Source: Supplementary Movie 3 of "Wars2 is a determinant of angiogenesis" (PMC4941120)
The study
The authors study Wars2, which encodes the mitochondrial tryptophanyl-tRNA synthetase, in rats, cultured human endothelial cells and zebrafish, and test whether it has a role in blood vessel formation.

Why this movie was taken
It is one of a set of time-lapse recordings of living zebrafish embryos: controls, and embryos injected at the one-cell stage with 0.5 or 1.0 ng of a morpholino that blocks translation of wars2. This one is a 0.5 ng embryo, in a close-up view of the vessels; a companion movie shows the whole embryo. The embryos are Tg(flk:EGFP), so endothelial cells are fluorescent (shown here in greyscale, bright on black). Embryos were lightly anaesthetised, embedded in low-melt agarose in a 96-well plate and imaged on an inverted fluorescence microscope. Single panel, 55 frames. Recording starts at 20 h post fertilization; the frame interval, total duration and scale are not given. The trunk vessels followed in the set include the intersegmental vessels and the dorsal longitudinal anastomotic vessels.

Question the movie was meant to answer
How do the trunk vessels develop over time in an embryo given the lower dose of wars2 morpholino, for comparison with control embryos?

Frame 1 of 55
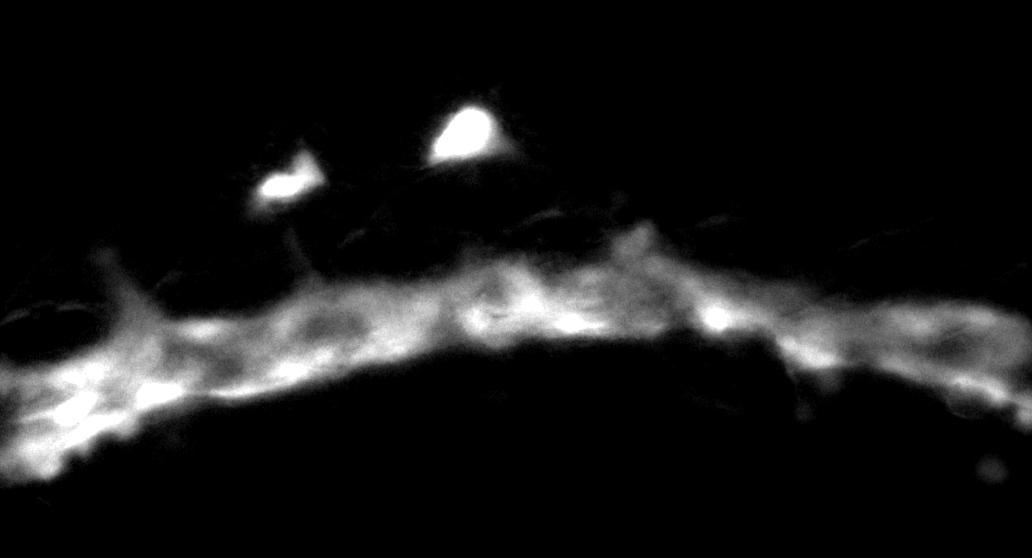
At the start of sprouting, endothelial cells have already assembled the axial vessels, visible as a thick flk:EGFP band along the trunk. It probably contains the forming dorsal aorta above and the cardinal vein below, though they cannot be separated here; the darker patches could be early lumen or thinner cell regions.

In normal embryos, VEGF-A from the somites activates endothelial receptors, and Notch signalling limits how many aortic cells become tip cells. These climb between somites from about 20 h, trailing stalk cells, then branch and join near the dorsal neural tube as the dorsal longitudinal anastomotic vessel.

Wars2 charges mitochondrial tRNA with tryptophan, so its loss should impair synthesis of respiratory-chain proteins. The movie tests whether partial knockdown slows or stops sprout growth, against control embryos.

At this moment the aorta is sending out its first intersegmental sprouts: two faint, slender processes and one short bud on its dorsal side, at unequal stages. Two very bright cells lie further dorsally. One sits above a slender process and could be its tip cell, but no continuous link is visible; the other appears isolated, so either might be a non-vascular reporter-expressing cell. A single frame cannot show any delay.

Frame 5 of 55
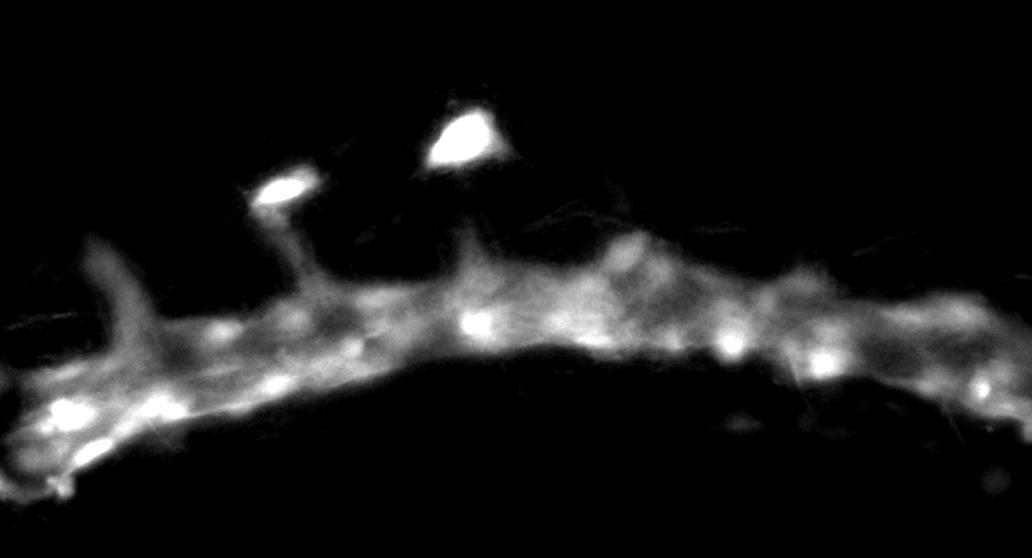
The aorta is adding sprouts and strengthening those it has started, so this dose of morpholino has not blocked the first step of angiogenesis. The left-most sprout thickens while gaining only a little height, which suggests that cytoplasm or whole endothelial cells are moving from the aortic wall into a process first laid down as a thin protrusion. The next sprout also fills out, and by now it appears to reach the bright cell above it. A third, slim sprout emerges farther along, while the older bud stays short and a low bulge rises beyond it. This graded order fits the usual head-to-tail sequence, since the whole-embryo view of this animal places the head to the left.

The bright cell changes shape and settles slightly toward the aorta instead of climbing as the sprout approaches, which weakens the earlier tip-cell idea; contact and mere overlap remain possible.

Within the axial band, bright cells shift and dark patches reshape, probably as aortic and venous cells rearrange. Any delay still needs the control.

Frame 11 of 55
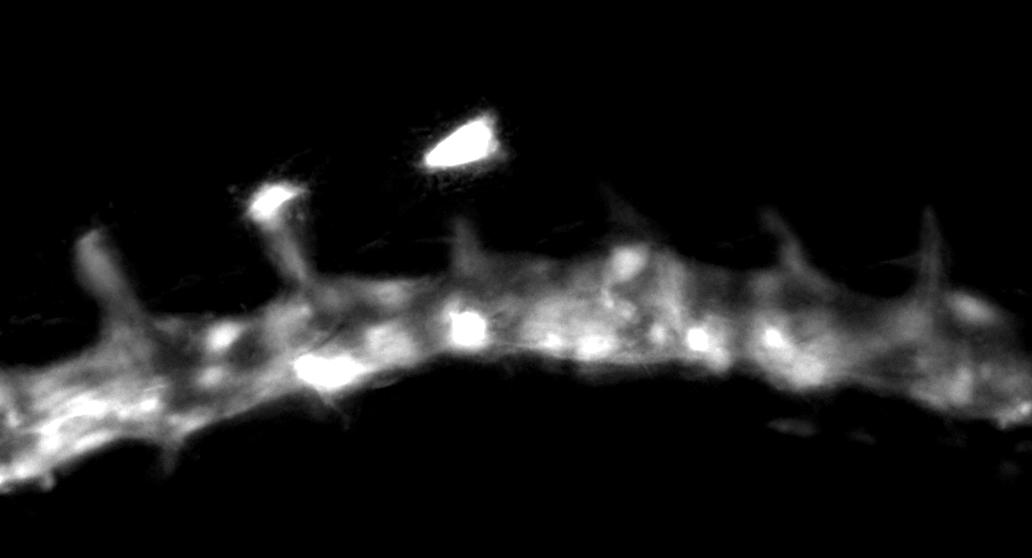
The aorta has started sprouts along the rest of the visible trunk, and six now stand at nearly regular intervals, about one per somite boundary. In other zebrafish studies, somite semaphorins acting through endothelial PlexinD1 confine sprouts to these boundaries; the spacing suggests that this guidance still works at this dose.

The newest sprouts extend as thin, tapering spikes, probably led by tip-cell filopodia. The farthest begins before its neighbour, which rises quickly late in the interval, so the head-to-tail order I suggested is not strict. A faint process also emerges beside the older bud.

The older sprouts gain almost no height. The left-most swells at its tip above a thinner neck, as if a cell body has moved into it; this could be a normal pause or early slowing. The bright cell over the second sprout sinks slightly, further weakening the tip-cell idea.

The ventral wall, presumably venous, pushes out a small process, perhaps an early venous sprout.

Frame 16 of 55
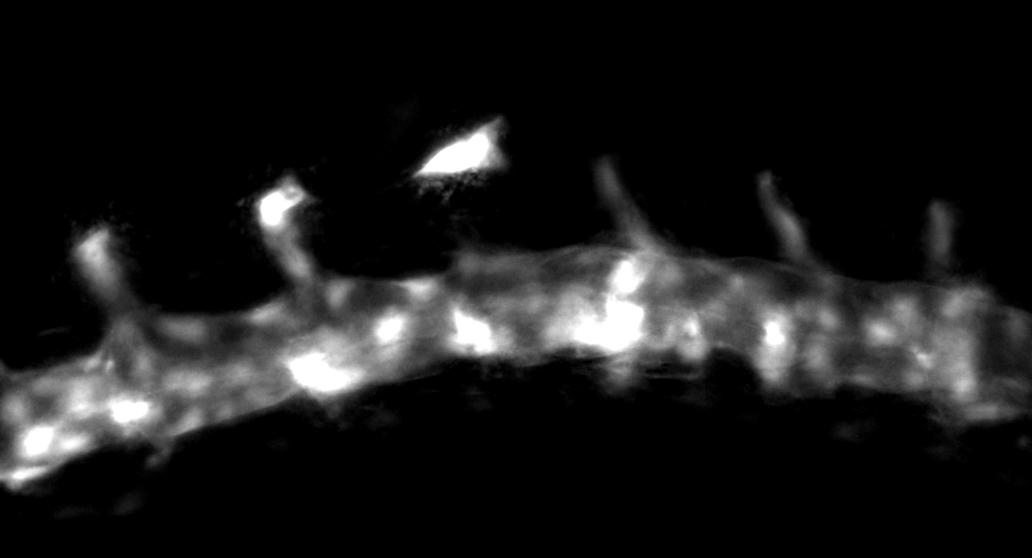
The aortic sprouts are now diverging in appearance, but the whole field jumps at frame 14, probably a refocus, so abrupt changes there need care. The fourth and fifth change from faint spikes into longer, more even columns, probably as endothelial cell bodies and cytoplasm follow the leading protrusions; part of the fourth's sudden clarity comes from the new focus. The sixth thickens and blunts without gaining height. The third fades until only a low rise on the aortic wall and a very faint haze toward the bright cell above remain. It fades as its neighbours sharpen, so a thin stalk lying out of focus explains this at least as well as retraction, and nothing here ties it to wars2 knockdown.

The two oldest sprouts still hardly climb, although the left-most brightens at its tip. The second now looks continuous with its bright cell, which changes shape along with the sprout's end; this revives the tip-cell idea I had discounted, though overlap remains possible.

Within the axial vessels, an arch of bright cells stands below the fourth sprout for two frames. Its far limb dims at the focus jump, so I cannot call this cell rearrangement. The small ventral process shortens, so it has not become a lasting venous sprout.

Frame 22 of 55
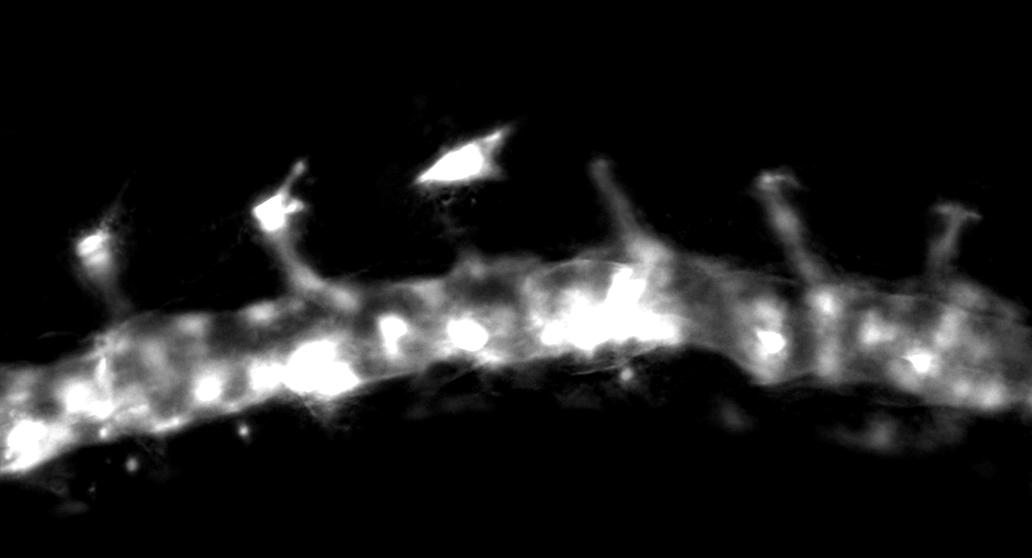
The sprouts have largely stopped gaining height, yet their leading ends are active, so the endothelial cells appear to be probing rather than stalled. The fifth and sixth sprouts, plain columns before, spread sideways into hooked or T-shaped ends, the fifth first. In other zebrafish work, primary sprouts advance in a saltatory way while filopodia extend and retract in all directions (PMC8440837), so a pause is not abnormal in itself. The separate, unequal ends have not formed a dorsal longitudinal vessel.

The bright cell on the second sprout pushes a thin process dorsally, along the sprout's path, strengthening its case as a tip cell. The left-most tip becomes compact and shows faint hair-like extensions, probably filopodia.

The fourth sprout keeps its height while its base brightens and broadens, perhaps as aortic cells gather to feed the stalk. In the third sprout's place, a faint strand now spans the gap from the aortic rise to the bright cell, so the stalk was probably thin or out of focus rather than lost. In the control embryo, sprouts also pause, around frames 11 to 16, but by frame 22 four of six have climbed to about twice the height seen here. The pause therefore looks longer in this embryo.

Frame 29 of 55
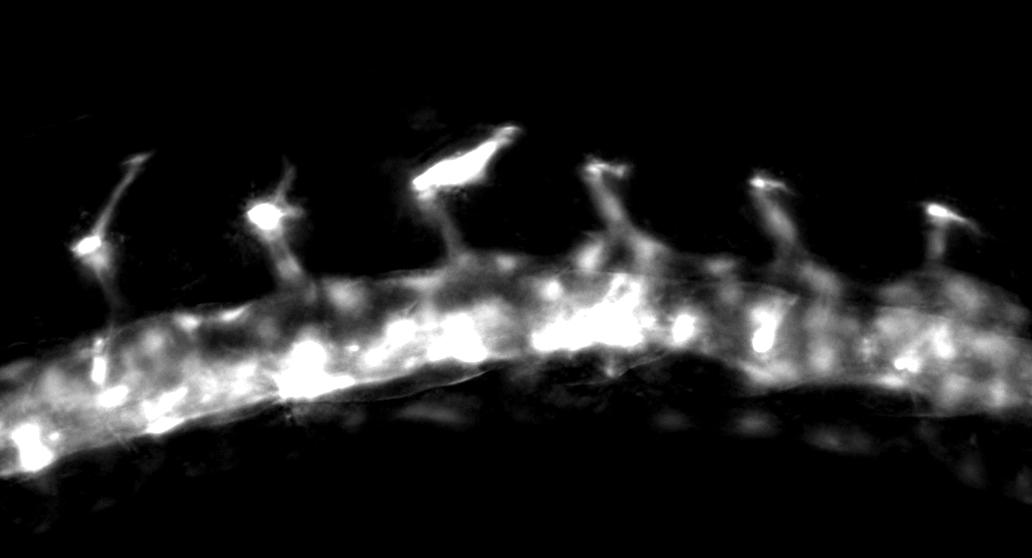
The endothelial sprouts are breaking their pause unevenly. The left-most sprout's tip cell pushes a long process dorsally while its bright body stays put; the process starts hair-thin, thickens, then flares at its end, as if filopodia probed first and cytoplasm followed. Its stalk near the aorta dims meanwhile. At this dose, then, at least one sprout can resume climbing.

The third sprout's faint strand brightens steadily into a column joining the aorta to the bright cell I had considered isolated, probably as cytoplasm fills a thin stalk, though some return to focus is possible. The bright cell elongates dorsally and now looks like this sprout's leading cell.

The fourth tip hooks sideways, as the fifth and sixth did, and a second limb rises beside its base, probably an aortic cell entering the stalk. The second, fifth and sixth gain little height, and no tips have joined dorsally.

Toward the left, the axial band resolves into a darker dorsal strip above a brighter ventral one, perhaps the aorta separating from the vein.

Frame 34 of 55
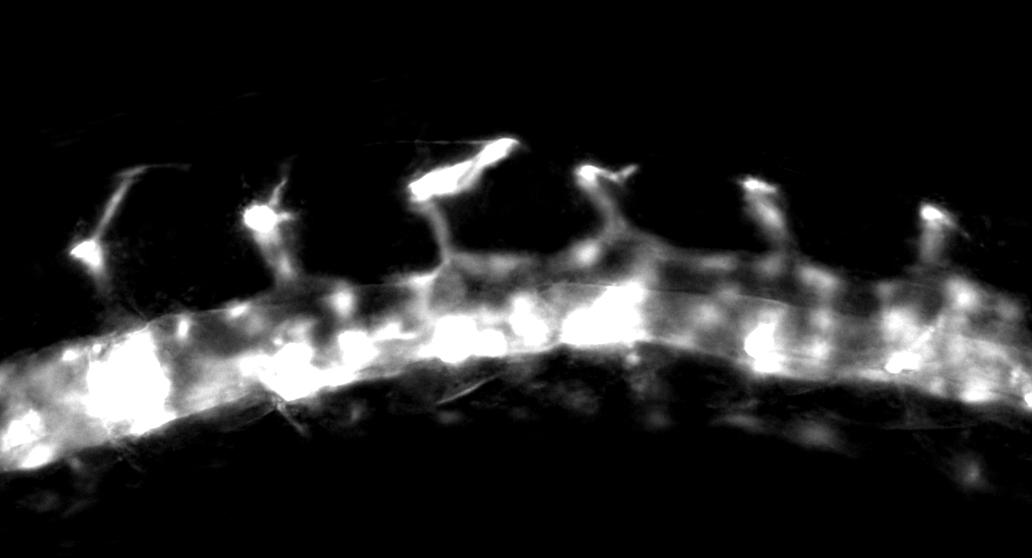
The most advanced endothelial cells are switching from climbing to reaching sideways, as tip cells do when a dorsal longitudinal vessel begins to form. The left-most sprout gains no height and its tip drops slightly; its process bends at the top and sends a thin arm along the trunk. A fine, very straight line also appears from the dorsal end of the third sprout's bright cell and runs headward toward the second sprout. It may be a long filopodium, and its connection to this sprout supports the tip-cell reading. Neither has met a partner.

The fourth sprout's side arm lengthens and forks, but the second, fifth and sixth sprouts still barely climb. The left-most stalk stays faint near the aorta but still links the tip cell to it.

Below this sprout, a bright mass gathers, shrinks briefly, then spans most of the axial band. Such quick swings fit mobile reporter-positive cells, possibly early blood cells pooling in the lumen, better than remodelling of the wall; my earlier explanation by wall-cell rearrangement may therefore be incomplete.

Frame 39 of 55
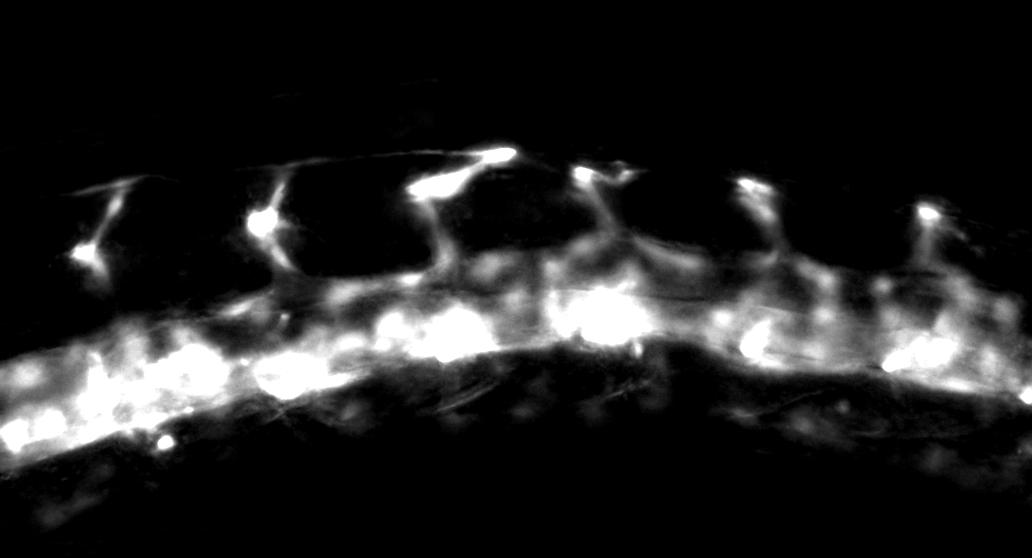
Two neighbouring tip cells have now probably made the first dorsal contact, the step that starts the dorsal longitudinal anastomotic vessel. The third sprout's thin process keeps lengthening while the second sprout climbs and sends its own short arm to meet it; late in the interval the two form one continuous, hair-thin line. This is likely a filopodial bridge, not yet a tube, and overlap in depth remains possible. The third sprout's leading cell slims as it reaches out, perhaps redistributing cytoplasm.

The left-most tip cell now reaches both ways along the trunk, but its dorsal process shortens and its stalk near the aorta fades almost to background. The neighbouring stalk stays bright, so a general focus shift is unlikely; thinning, detachment or a local tilt out of focus could explain it. The fourth to sixth sprouts barely advance, so progress remains uneven.

Bright masses in the axial vessels keep shifting, one appearing below the fifth sprout and vanishing within a frame, which supports mobile blood cells. A round cell appears just outside the ventral wall and moves back and forth, possibly a wandering blood cell or macrophage.

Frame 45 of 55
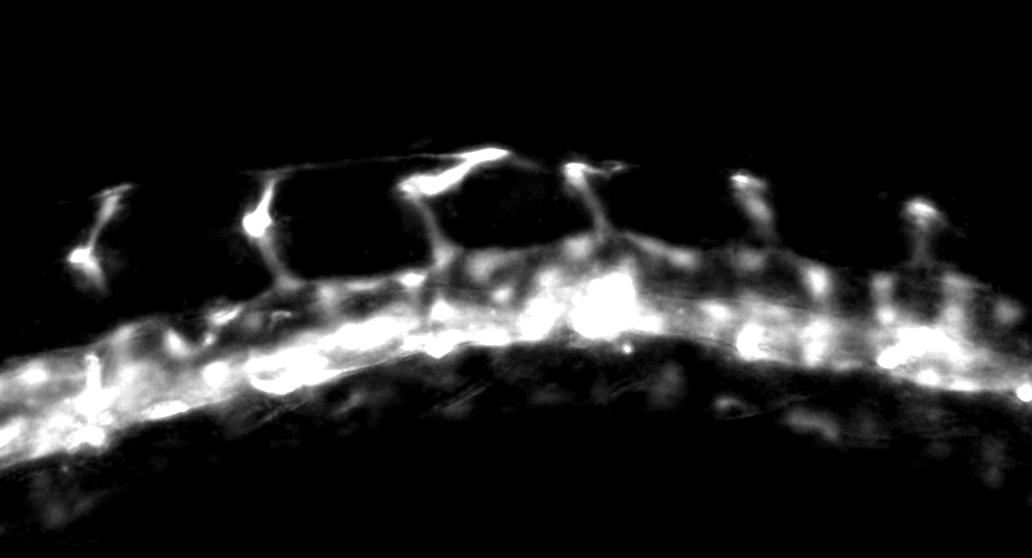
The endothelial cells hold their first dorsal contact but do not reinforce it. The thin bridge between the second and third sprouts persists throughout, which makes chance overlap less likely; it is clearest early in the interval, then its middle dims to about half. The second sprout's upper process does brighten and thicken, and its stalk evens into a continuous column down to the aorta, probably as cytoplasm spreads along it. The third sprout's leading cell also keeps a faint process angled toward the fourth, without clear contact. The left-most tip cell, still unpartnered, shortens its side arms, and the signal between its stalk and the aorta has fallen to background. The fifth and sixth sprouts still barely climb.

In the axial vessels, a large bright mass left of the second sprout breaks up within two frames, and another below the fifth comes and goes. Such fast turnover again fits blood cells, perhaps being moved by early flow. The clearing leaves the darker dorsal strip more distinct, and a cell within it changes from rounded to hooked. The round cell outside reaches the ventral wall, then can no longer be distinguished.

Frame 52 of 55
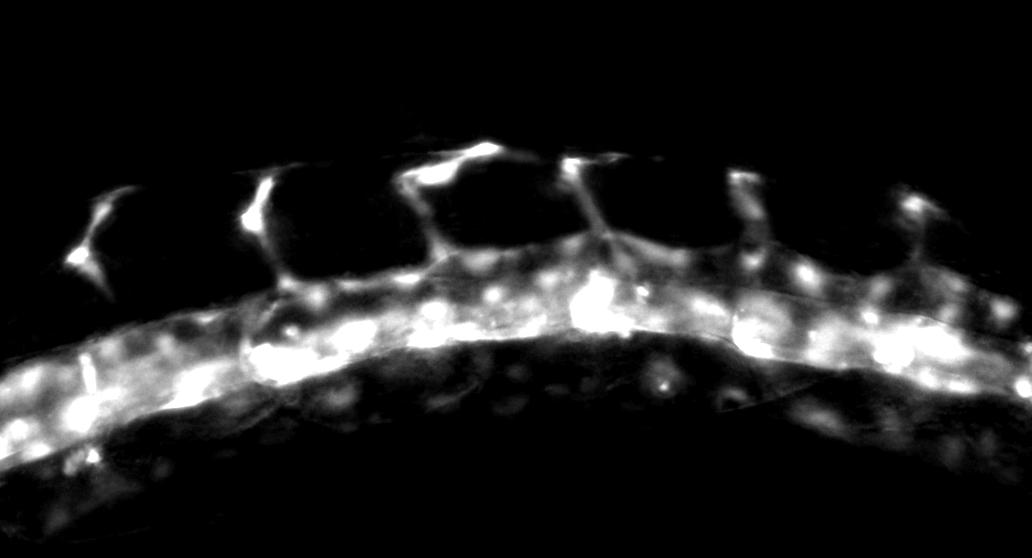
The endothelial cells are not turning their first dorsal contact into a vessel. The bridge between the second and third sprouts keeps thinning and parts in the middle at about frame 50, leaving a short arm on the second tip and traces near the third, while both tip-cell bodies stay bright. It was probably a filopodial contact that is withdrawing, though a small focus shift could hide so fine a strand. In other zebrafish work, lowering VE-cadherin makes tip filopodia touch and retract in this way (PMC2685470); nothing here reports junctions. All six sprouts hold their height, the second sprout's lower stalk dims, and the left-most stalk still tapers to a point short of the aorta.

The axial vessels change more. The aorta's dorsal wall sharpens into a thin line above a darker strip, and the bright mass below the fourth sprout shrinks, as expected if a lumen is opening or clearing of cells. Below the second sprout, a bright rounded cell appears beside the hooked one; both are visible for about three frames, then the hooked one flattens into a thin strand along the edge of a dark pocket. They are therefore probably two cells, the rounded one perhaps a blood cell. Small bright bodies appear just outside the ventral wall at the left and persist; they could be a cell that has left the vessel, or debris from a dying one.

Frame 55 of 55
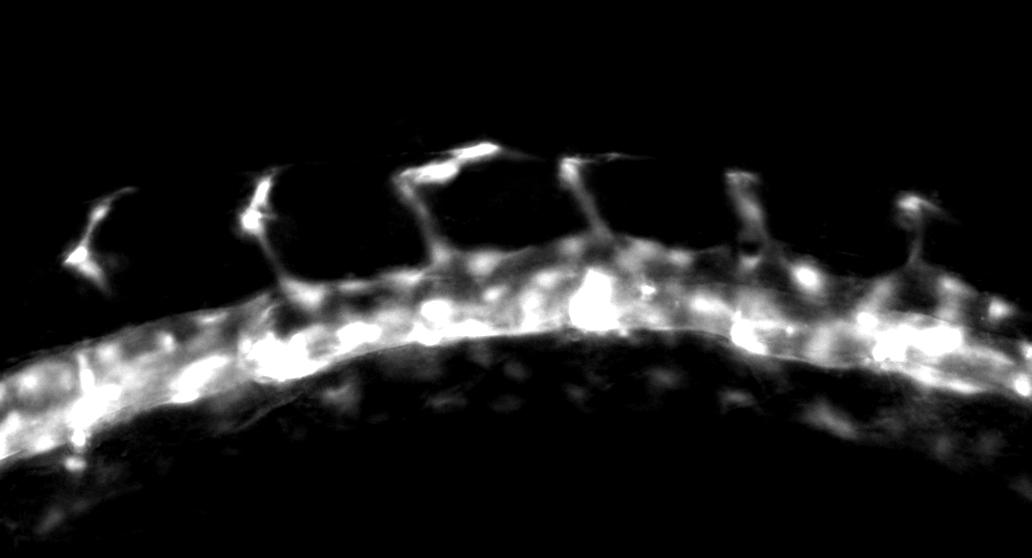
The endothelial network ends the recording unfinished: six sprouts stand along the trunk, but no continuous dorsal longitudinal vessel joins them and the lost bridge has not re-formed. The tip cells still look active. The second sprout's cell body puts out short side protrusions in the last two frames, and the third and fourth keep thin arms reaching along the trunk. The sixth sprout's stalk stays thin and faint, while the left-most still shows no aortic attachment. At the fifth sprout's base, a dark pocket with a bright rim widens, perhaps a vacuole or early local lumen.

In the axial vessels, the rounded cell below the second sprout merges with the bright mass by the third frame, favouring a mobile blood cell over a wall cell. The small ventral bodies now adjoin the vein, so my debris reading weakens; they may be a venous protrusion or a cell at its wall.

This dose therefore permits sprouting here, but dorsal extension and joining are incomplete. The control embryo at the same frame number has sprouts about twice as tall and a dorsal longitudinal vessel that was already continuous by about frame 39, so this embryo lags, if the two were filmed at the same interval.

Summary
Endothelial cells of the aorta build the trunk vessels by sending sprouts between the somites. Tip cells lead and stalk cells follow, and neighbouring tips must join dorsally to make the longitudinal vessel. Recording starts at 20 h post fertilization; without a frame interval, later times are frame numbers. At frame 1 the aorta carries two slender sprouts and a bud. By frame 11 six sprouts stand at roughly somite spacing. The third sprout fades around frame 16, probably as a thin stalk out of focus after the field jumps at frame 14; a faint strand spans its gap by frame 22 and becomes a column by frame 29. Several tips pause and spread sideways (frames 22–29), while the left-most extends a long dorsal process by frame 29 that later shortens. From frame 34 tips reach along the trunk, and a hair-thin bridge links the second and third sprouts from frame 39, is clearest near frame 41, then thins and parts at about frame 50. The axial band resolves into a darker dorsal strip, probably aorta, over a brighter ventral one, while bright masses inside shift rapidly, probably blood cells. At frame 55 the sprouts remain unjoined.

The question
After 0.5 ng of morpholino, the aorta still starts regularly spaced sprouts (frames 1–11), and tip cells stay active to the end, but dorsal progress falls well short of the control. The control embryo starts from a similar stage and also pauses (frames 11–16). By frame 22 four of its six sprouts stand about twice as tall as those here, and by about frame 39 its dorsal longitudinal vessel is continuous. In this embryo most sprouts gain little height after frame 16, the single bridge does not last, and no dorsal vessel exists at frame 55. A companion whole-embryo recording, recognisable as this animal by its two bright dorsal cells, runs to frame 71 without one; it is listed as 1.0 ng vessel detail, so its label is probably swapped. The comparison supports impaired, not merely briefly delayed, dorsal growth, assuming equal frame intervals and similar trunk positions. In other zebrafish work, knockdown of the mitochondrial phenylalanyl-tRNA synthetase also impaired intersegmental and dorsal longitudinal vessels (PMC8440837). One embryo per group cannot separate wars2 loss from morpholino toxicity, general developmental delay, mounting or variation.

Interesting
1. Two very bright cells lie dorsally before sprouts visibly reach them (frame 1). They move slightly toward the aorta rather than climbing, and later seem to lead the second and third sprouts (frame 29). They could be early tip cells on unseen stalks, or separate reporter-positive cells that are incorporated or merely overlap. Confidence in a tip-cell role is moderate. Confocal stacks with an endothelial nuclear reporter, plus photoconversion of single cells, would test this.

2. The left-most stalk near the aorta dims from about frame 22 and reaches background by frame 40, while its neighbour's stalk stays visible; the sprout still ends short of the aorta at frame 55, and at frame 71 in the companion recording. It may have detached, or its base may be thin or locally out of focus. Confidence in detachment is moderate. A membrane reporter with z-stacks and junction staining would decide.

3. The dorsal bridge persists for about ten frames, then parts. In other zebrafish work, tip contacts touch and retract when VE-cadherin is low (PMC2685470), and dorsal joining also suffers when blood flow is reduced (PMC8977097), so weak junctions or poor flow could each explain it. Confidence is moderate for the contact, low for the cause. Live VE-cadherin imaging with flow measurement in controls, wars2 mutants and RNA-rescued embryos would test it.

